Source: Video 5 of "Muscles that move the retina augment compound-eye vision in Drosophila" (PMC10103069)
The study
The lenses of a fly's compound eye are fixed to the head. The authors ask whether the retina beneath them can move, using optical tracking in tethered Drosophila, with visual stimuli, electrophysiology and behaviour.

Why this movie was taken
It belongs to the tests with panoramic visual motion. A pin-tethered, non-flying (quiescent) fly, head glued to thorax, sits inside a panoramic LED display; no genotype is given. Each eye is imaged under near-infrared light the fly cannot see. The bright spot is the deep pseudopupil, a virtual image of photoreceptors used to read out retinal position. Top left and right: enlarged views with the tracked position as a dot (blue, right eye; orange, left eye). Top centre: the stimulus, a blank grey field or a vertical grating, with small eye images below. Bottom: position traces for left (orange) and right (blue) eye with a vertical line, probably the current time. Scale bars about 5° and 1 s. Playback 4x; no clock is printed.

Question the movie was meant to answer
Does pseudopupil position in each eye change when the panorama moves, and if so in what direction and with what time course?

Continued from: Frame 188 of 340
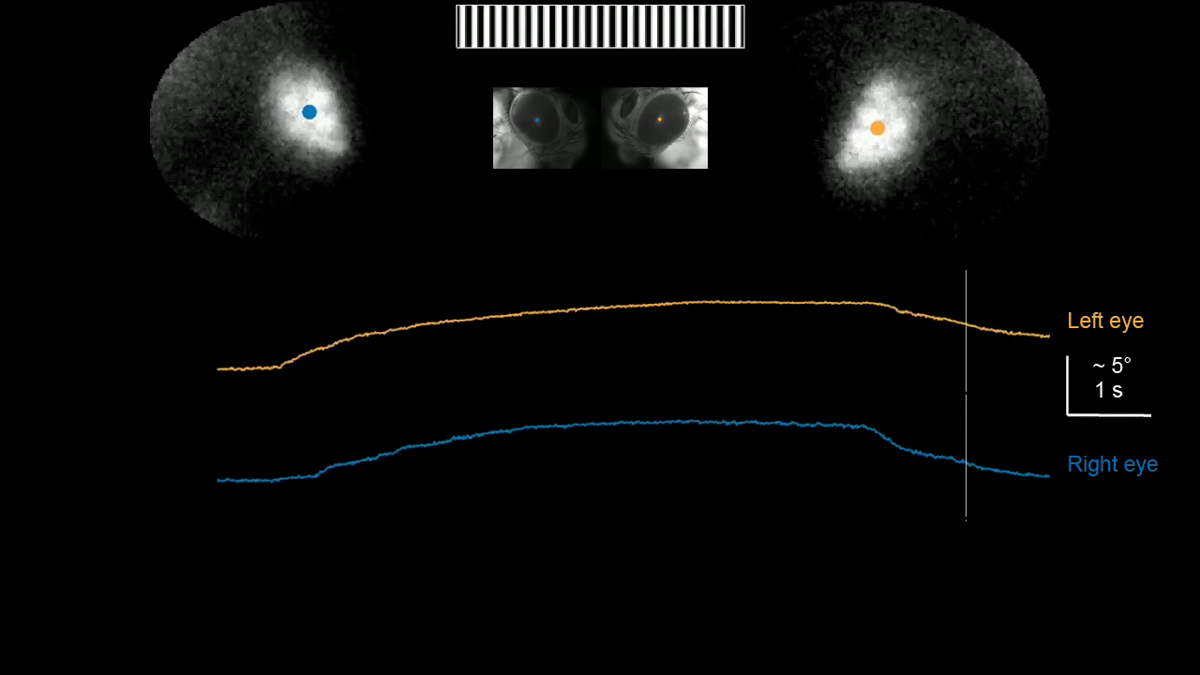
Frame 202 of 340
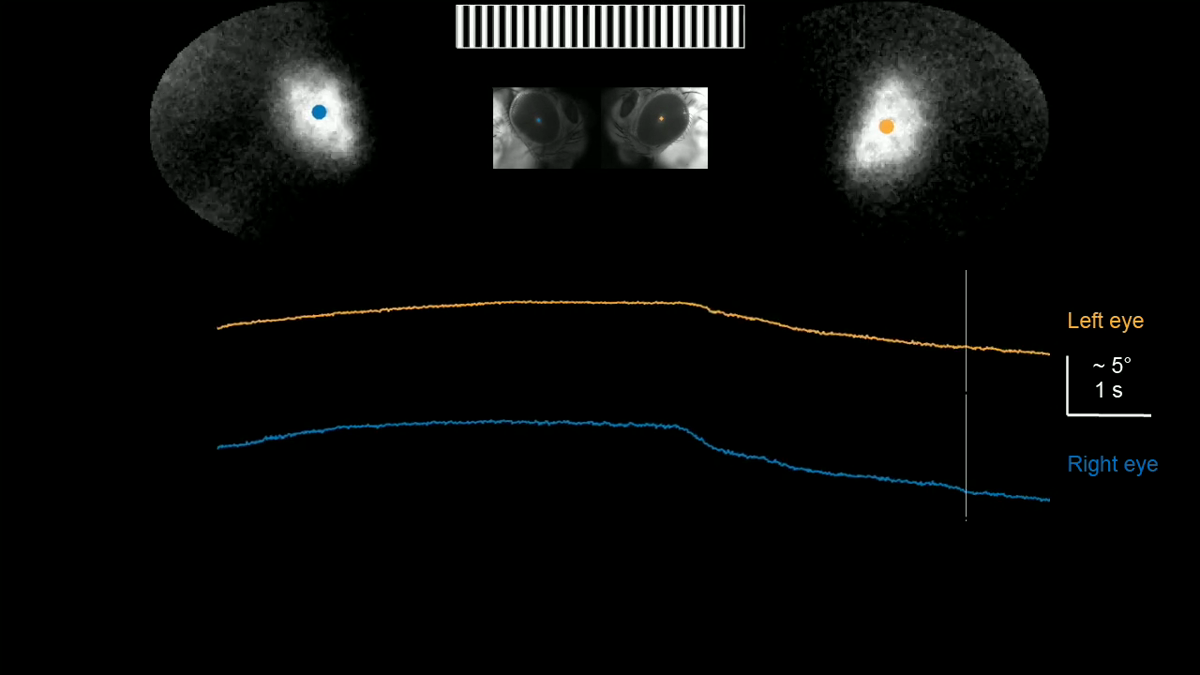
Both retinas keep gliding toward the fly's left while the grating persists, and neither has settled more than three seconds after this shift began. Over about 2.2 s the right retina gains roughly 2.4° toward the midline and the left about 2° away from it, both well below their initial speed. Slowing without stopping fits continued motion drive working against rising elastic load or adaptation.

The right is now nearly 1° beyond its previous leftward hold, whereas the left is still almost 2° short of its own. That corrects my earlier suggestion that the right's repeated stopping place could be a mechanical limit: end positions vary between bouts, so they probably reflect the current balance of muscle forces.

Near the end, the right retina briefly speeds up to about 1.5–2° per second for a few tenths of a second while the left pauses. This is gentler than the left eye's earlier steps, but it again shows one eye changing speed alone; perhaps small bursts of muscle activity are added independently to each eye's slow drive. The surge continues the glide, so it is not a reset.

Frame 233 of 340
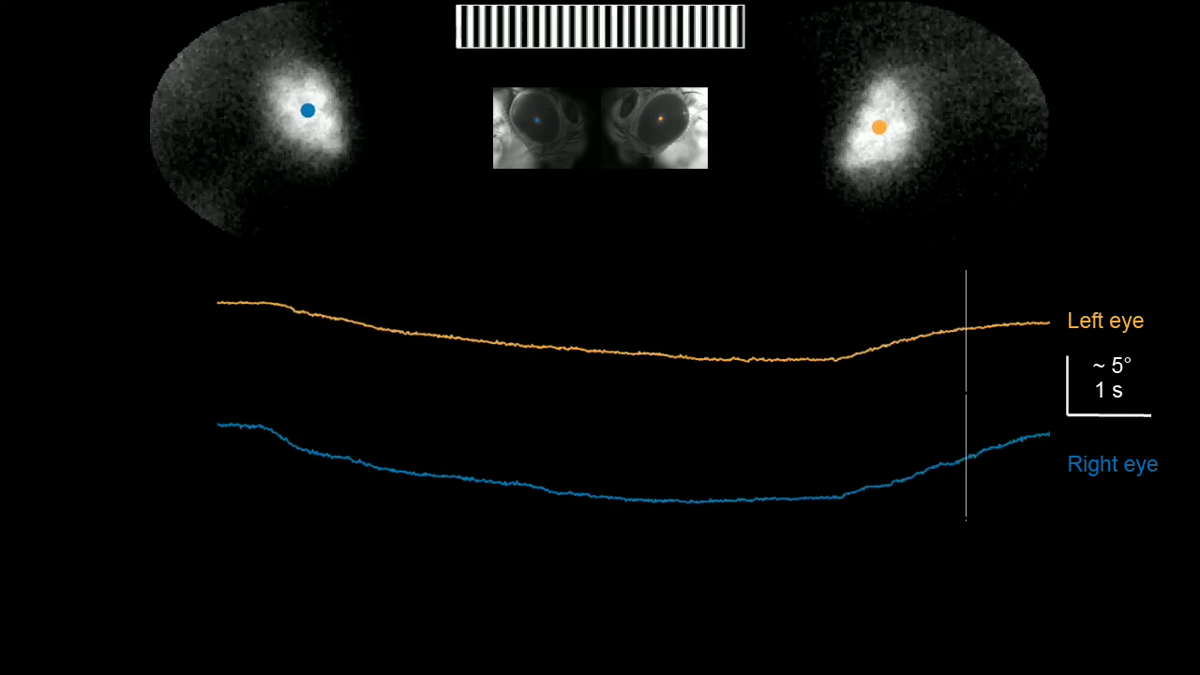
The retinas have reversed again and now slide toward the fly's right as the sixth grating bout drifts toward its left, keeping both the alternation and the match with the stripes intact. The leftward glide ended first: each retina added about 1°, with the left creeping until about the switch to grey. Totals were roughly 6.3° (right) and 5° (left). During two seconds of grey the left held, while the right eased back about 0.3°, again toward the middle of its range, which suggests slight elastic recoil against an otherwise maintained pull.

When stripes return, both retinas start almost together and stay level for about 0.8 s. Then the left, going toward the midline, slows while the right keeps going, so after 1.4 s the outward-moving right has covered about 3.2° against 2.6°. My rule that the midline-going eye leads is therefore not fixed. The right retina had just been displaced farther, so greater stored tension may be helping its return, though stronger muscle drive is an alternative.

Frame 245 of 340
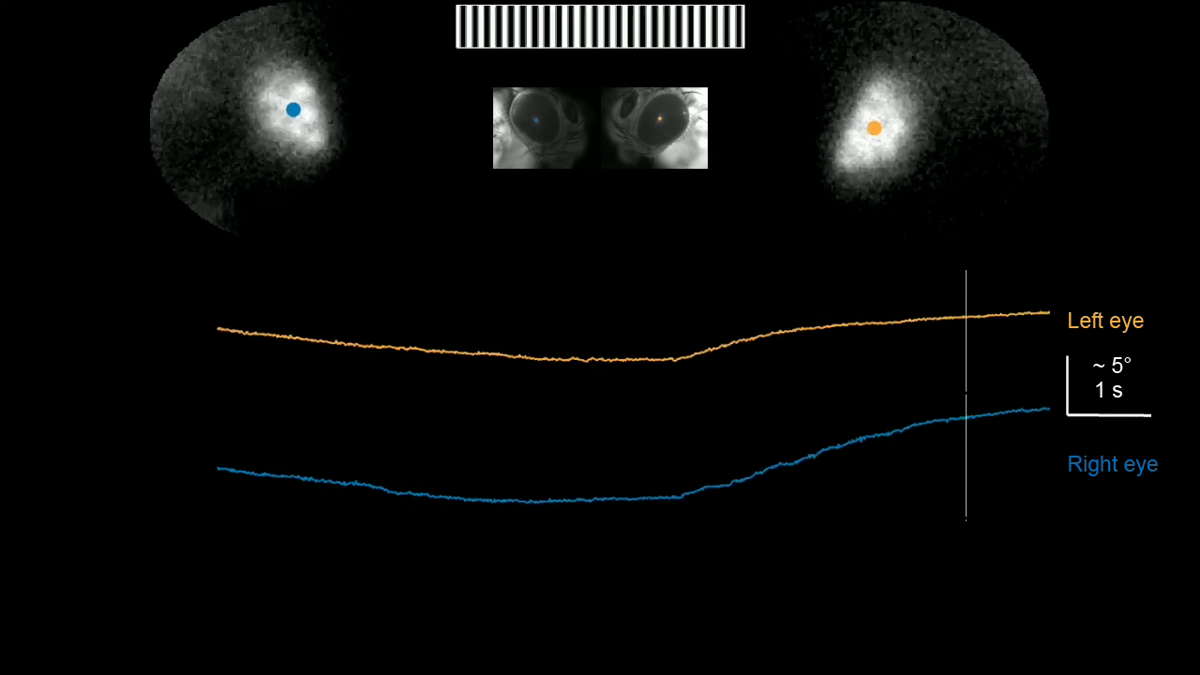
The right retina now carries most of the rightward shift, sliding about 3.5° farther from the midline in 1.9 s while the left adds only about 1°. Since the reversal they have travelled nearly 7° and about 3.5°. The grating is still drifting and both are still creeping, so each probably still receives motion drive. Both eyes face the same yaw motion, which can explain their shared direction without a common command: in a companion recording with motion on one side only, just the eye on that side moved. Unequal travel could then reflect unequal drive or muscle pull in the two eyes.

The right has already moved about half a degree beyond its last rightward hold, whereas the left is about 1° short of its own. The right also kept about 2° per second for most of the interval before slowing. Elastic recoil should be fastest at first and fade as the tissue returns, so the stored tension I suggested cannot be the whole explanation; sustained active pull, or steady release of an antagonist, is more likely. There is still no reset stroke.

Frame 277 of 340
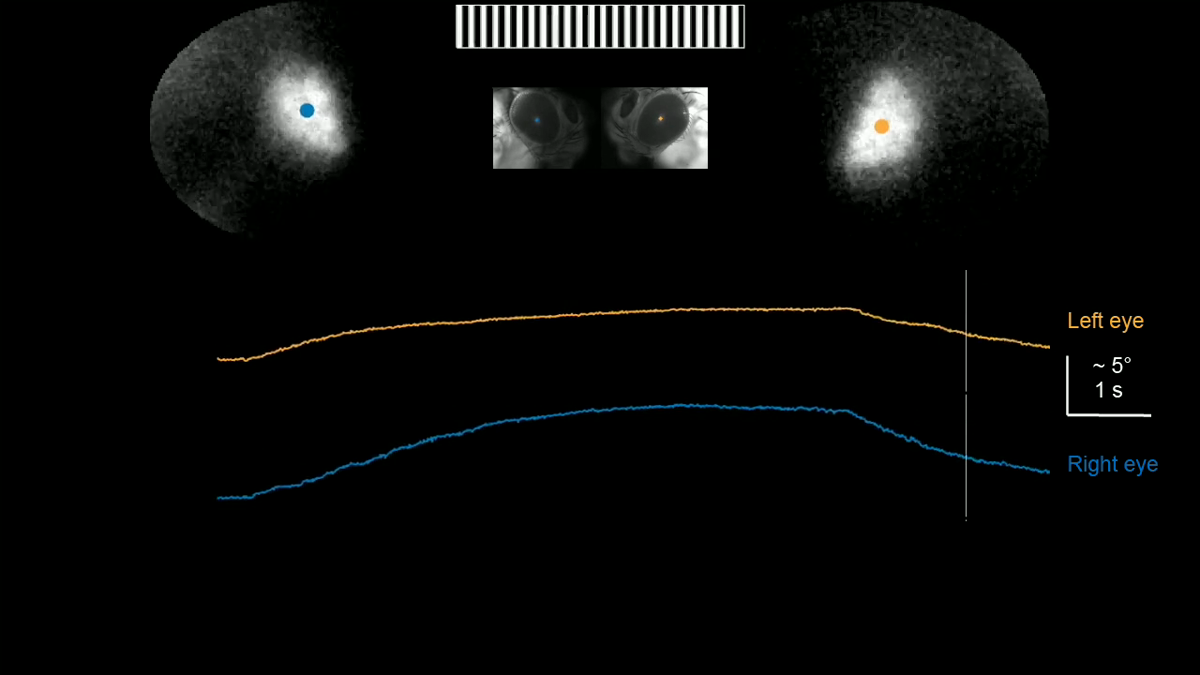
The retinas have reversed again and now slide toward the fly's left as the stripes turn toward its right, the seventh grating bout in strict alternation. First, the rightward glide ended: the left retina crept another 0.7° and the right about 1°, both stopping near the switch to grey, with totals of roughly 4.2° and 7.7°. During two seconds of grey the left held while the right eased back about 0.4°. This is the third such slip toward mid-range, from holds on either side, supporting slight elastic recoil against a largely maintained pull.

When the stripes return, both retinas start together. In 1.4 s the right moves nearly 4° toward the midline, slowing as it goes, and the left only about 2.1° away from it. The left starts briskly but without the distinct step of the earlier leftward bouts, so that step is not an obligatory part of its outward movement.

The right retina has now outtravelled the left in both directions, so its motor gain is probably higher at present, on top of any medial advantage. Both eyes' lines of sight again go with the stripes.

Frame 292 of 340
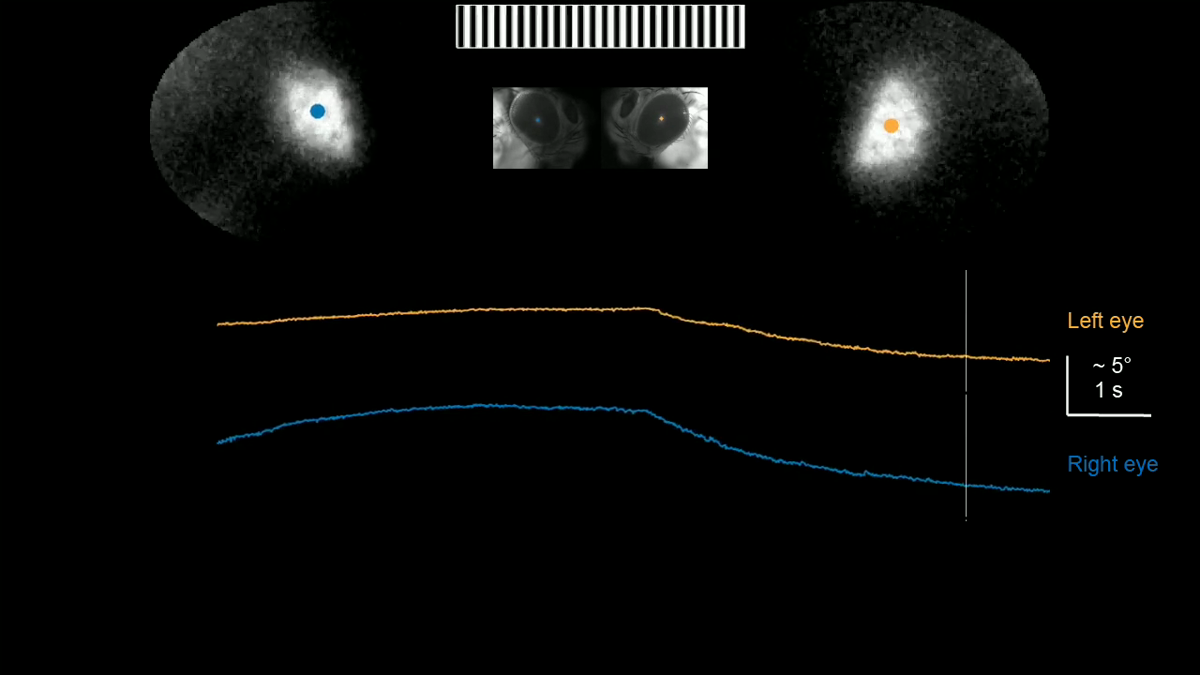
Both retinas are still being driven toward the fly's left while the grating's stripes keep changing phase, but the movement is running down. Over about 2.4 s the right retina gains some 2.4° toward the midline and the left about 1.9° away from it, bringing their totals to about 6.3° and 4°. Most of that difference arose in the first second and a half; since then they have moved at more similar rates. The left has slowed to roughly half a degree per second or less, while the right creeps slightly faster.

The left is almost back at its last leftward hold, whereas the right, despite travelling farther, is still about 1° short of its own. Its larger excursion therefore mostly retraces its larger previous rightward one. That fits a persistently higher motor gain in the right eye, but starting farther out could also contribute. Continued creep probably reflects muscle pull working against rising elastic load or adapting motion signals. There is no reset stroke.

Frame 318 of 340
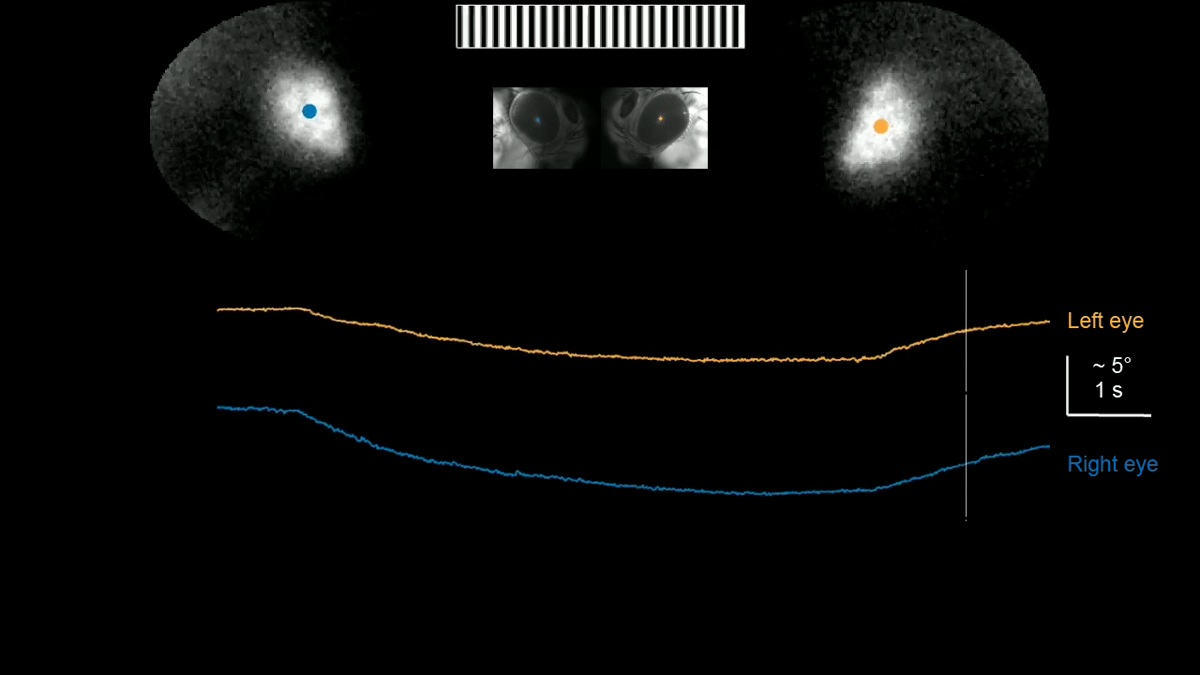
The retinas reverse once more and slide toward the fly's right as the stripes turn toward its left, so eight grating bouts have now driven them strictly alternately. The leftward glide first ran down: the left retina added about 0.4° and the right about 0.7°, stopping near the switch to grey with totals of roughly 4.3° and 7°. Both thus returned close to their previous leftward holds. During about two seconds of grey the left held, while the right again eased back some 0.3°.

When the stripes return, both start almost together, and in just over a second the left moves about 2.3° toward the midline and the right about 2.2° away from it. The reversal is roughly ten times faster than the right's slip in grey, so passive recoil cannot account for it; the pattern must change muscle drive. The right starts no faster despite its larger preceding displacement, which weakens my idea that it has a uniformly higher gain: its extra travel seems to come from moving longer. In all eight bouts the lines of sight have turned with the stripes, as image following requires.

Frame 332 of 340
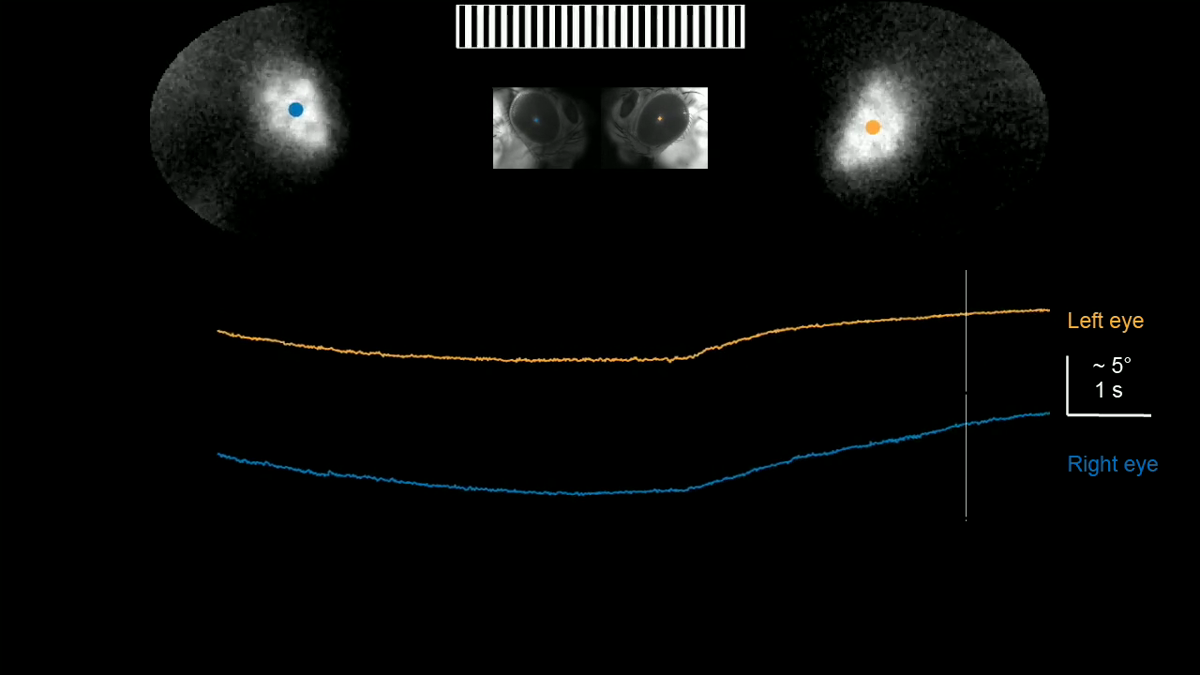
The right retina again carries most of the rightward shift because it keeps sliding after the left has slowed. Over about 2.2 s, with the stripes still drifting toward the fly's left, it moves about 3.4° farther from the midline while the left adds only about 1.4° toward it, for totals of roughly 5.6° and 3.7°. This repeats the previous rightward bout and supports longer-lasting movement, rather than a faster start, as the source of the right eye's larger travel.

The left is within about 0.5° of its previous rightward hold and the right about 1.3° short of its own, both still closing. These similar end positions fit opposing muscle forces approaching a repeatable balance, with each eye settling at its own pace. Probably each eye is driven by the motion it sees, acting on somewhat different muscle or tissue mechanics.

No reset stroke has appeared in the bouts followed so far. The eyes thus show slow, conjugate, alternating shifts that turn gaze with the stripes and are largely held in grey, as a stabilising reflex would predict.

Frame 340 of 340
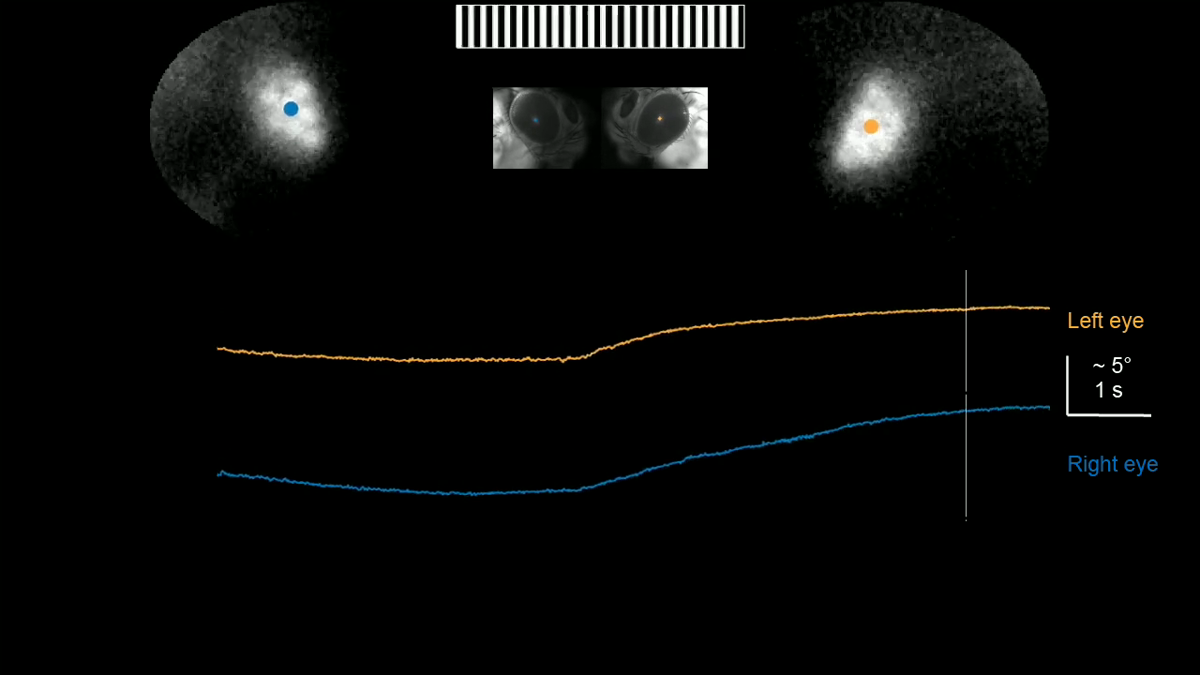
The retinas are completing their rightward shift, and the right eye, slow to settle throughout this bout, is now braking too. Over about 1.3 s with the stripes still drifting, the right retina moves about 1° farther from the midline, slowing from over 1° per second to about 0.6° per second. The left adds only about 0.4° toward it. Totals are now near 6.7° and 4.1°, about 4.6 s after onset.

Both have almost reached their previous rightward holds, and the traces flatten further just beyond the time line. The last three shifts thus retrace nearly the same path, as if opposing muscle forces, tissue elasticity and fading motion drive reach similar balances each time. The right eye's longer course probably reflects its own muscle or tissue mechanics.

Overall, pseudopupil position does change with the panorama: both retinas shift conjugately, reverse when the stripes reverse, slow over several seconds and largely hold in grey. The photoreceptors slide against the stripes, so behind inverting lenses their lines of sight turn with them. Such following reduces image slip, mainly early in each bout when the retinas are fastest.

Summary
The lenses are fixed to the head, but the fly's photoreceptors lie in a soft retina that small muscles probably slide beneath them. Near-infrared pseudopupil tracking reports that sliding. Direction-selective motion circuits probably supply the command; in other work T4/T5 cells feed the neurons that control optomotor gaze stabilisation [PMC10115446].

By the time scale on the traces the movie covers about 54 s. Eight grating bouts of about 5 s, separated by about 2 s of grey, drove both retinas alternately toward the fly's left and right. Bouts began near 0.6, 7.6, 15, 21, 28, 35, 42 and 49 s. The stripes advanced about one cycle per second and reversed direction with every bout. Each shift was conjugate: one retina moved toward the midline as the other moved away. Shifts began at about 1.5–3.5° per second, slowed over several seconds, and reached roughly 4–8°. In grey both retinas largely held position. The right retina's rightward excursions grew in the later bouts, to nearly 8°. No fast reset stroke appeared.

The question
Yes: pseudopupil position changes in both eyes when the panorama moves, and its direction depends on the stripes. In all eight bouts the pseudopupils moved opposite to the drawn stripes (frames 13 and 277, retinas to the fly's left; frames 57 and 340, to its right). Because each lens inverts the image [PMC5584993], photoreceptors sliding against the stripes turn their lines of sight with them, so gaze follows the motion. This assumes the panorama is drawn as seen from in front, like the eye images. Two companion movies support that: one-sided motion moves only the eye on the grating's side, and a flying fly steers with the stripes only under this layout. The time course is fast at first, slowing over about 3–5 s, then held in grey. The stripes do not slow, so following is incomplete late in each bout. The stripes' angular size is not given, so gain cannot be calculated. There is no stationary-grating control here, and only one fly is shown.

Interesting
1. The retinas hold in grey; only the right slips back clearly, by about 0.3–0.4° in 2 s in the later gaps. This suggests maintained muscle tone or a very slowly relaxing tissue. The hold is clear; its cause is uncertain. Silencing retinal motor neurons during grey would separate these: tone-dependent positions should collapse.

2. The eyes share direction but not kinetics. In later rightward bouts the left slows early while the right glides on, and small quick steps sometimes occur in one eye only. In the one-sided companion movie the unstimulated eye stayed nearly still, so each eye seems driven mainly by the motion it sees, and conjugacy here may simply reflect both seeing the same rotation. I am fairly sure of separate drive, less sure about the amplitude differences, because the degree scale is approximate and its calibration may differ between eyes. Recording or imaging both eyes' motor neurons would test it.

3. Reset strokes are absent in this resting fly. In the companion movie of a flying fly, quick jumps of up to about 3° did interrupt the slow glide, mostly against its direction. Flight may therefore enable resets, as in the slow and fast phases of optokinetic nystagmus, but this compares single recordings. Longer constant-direction motion in the same fly, at rest and in flight, would show whether resets depend on state or on reaching the range limit.

